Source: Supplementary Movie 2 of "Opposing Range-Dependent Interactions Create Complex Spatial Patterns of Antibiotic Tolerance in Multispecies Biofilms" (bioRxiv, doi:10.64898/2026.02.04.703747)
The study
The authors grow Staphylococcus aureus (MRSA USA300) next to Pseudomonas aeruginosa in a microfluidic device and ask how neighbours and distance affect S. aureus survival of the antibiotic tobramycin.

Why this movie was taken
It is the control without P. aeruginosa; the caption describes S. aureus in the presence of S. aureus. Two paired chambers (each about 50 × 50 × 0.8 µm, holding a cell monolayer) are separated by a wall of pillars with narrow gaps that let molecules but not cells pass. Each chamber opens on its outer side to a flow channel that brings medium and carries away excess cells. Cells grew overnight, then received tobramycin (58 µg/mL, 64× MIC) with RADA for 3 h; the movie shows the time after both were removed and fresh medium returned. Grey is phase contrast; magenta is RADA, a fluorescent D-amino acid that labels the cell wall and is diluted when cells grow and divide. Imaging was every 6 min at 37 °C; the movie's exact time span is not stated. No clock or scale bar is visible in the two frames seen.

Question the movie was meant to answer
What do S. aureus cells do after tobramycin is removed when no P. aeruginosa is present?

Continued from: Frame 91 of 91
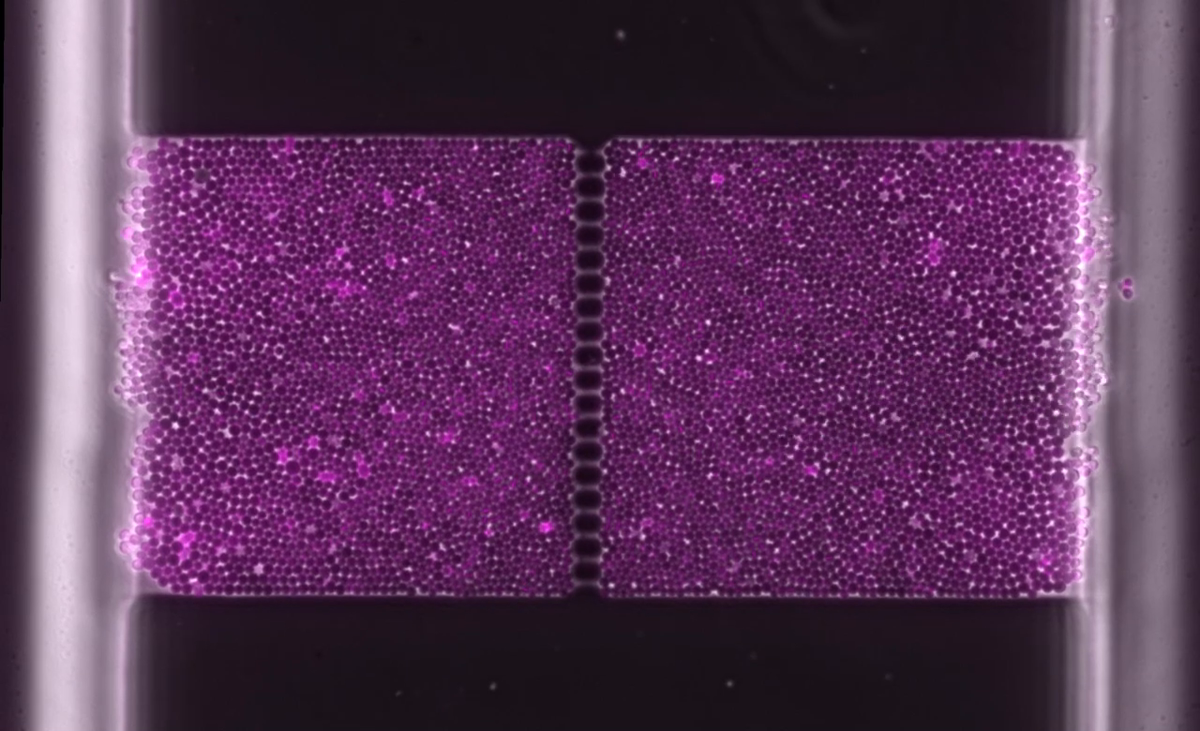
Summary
In a growing S. aureus monolayer, dividing cocci push their neighbours toward the open mouth, where flow removes the surplus; new wall made without RADA dilutes the label. Tobramycin, by corrupting translation, can stop this outflow while leaving walls intact. At drug removal both chambers were full and labelled, with larger cells near the channels and smaller, packed, blurred cells near the pillars. From the start, a band midway between the side walls slid outward in both chambers, by up to about four cell diameters in the first 54 minutes (frame 10) and several more by about 2 hours (frame 22), in short slips. The movement then slowed. Around 4 to 4.5 hours (frame 46), the inner right population slid outward abruptly and its blurred, RADA-rich texture resolved into distinct, dimmer cocci; the left followed. From about 5.7 hours to the end at about 9 hours, most labelled cells kept their neighbours, RADA faded slowly and at similar rates throughout, and flow thinned the mouths. No widespread lysis appeared.

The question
Without P. aeruginosa, the S. aureus cells in this chamber pair do not visibly regrow within about 9 hours of tobramycin removal. Frames 70 and 91 show this best: the labelled landmarks match almost cell for cell, with no unlabelled patch and no renewed outflow. In the same study's movie with P. aeruginosa, nearly label-free clones are obvious by frame 58 and cover about a third of the chamber interior by frame 91, so such clones would have been seen here. The earlier displacement does not change the answer: it decayed instead of accelerating, and moving cells lost no more RADA than still ones. Brief growth of a few cells cannot be excluded, since I could not resolve divisions. The movie cannot separate dead cells from dormant ones, or exclude rare late survivors.

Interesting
First, much movement occurred with no sign of growth. The largest slips fell within about one or two frames of each other in the two chambers, which suggests a shared mechanical trigger, such as a change in flow or pressure, acting on an overcrowded layer. Confidence is moderate for relaxation of crowding and low for the trigger. Logging channel pressure, together with chambers of cells killed before imaging, would test it.

Second, the inner layers rearranged abruptly near 4 hours, becoming flatter and clearer. Stacked or squeezed cells may have yielded once cells at the mouth were lost or the pressure changed. I am fairly sure of the rearrangement, but not its cause. Confocal stacks would show whether cells had overlapped.

Third, a few cells stayed much more RADA-bright than their neighbours throughout. They may have kept building wall during treatment, or be damaged cells that trapped dye. Confidence in either is low. RADA combined with a viability dye, and mutants lacking the enzymes that incorporate D-amino acids, could distinguish them.

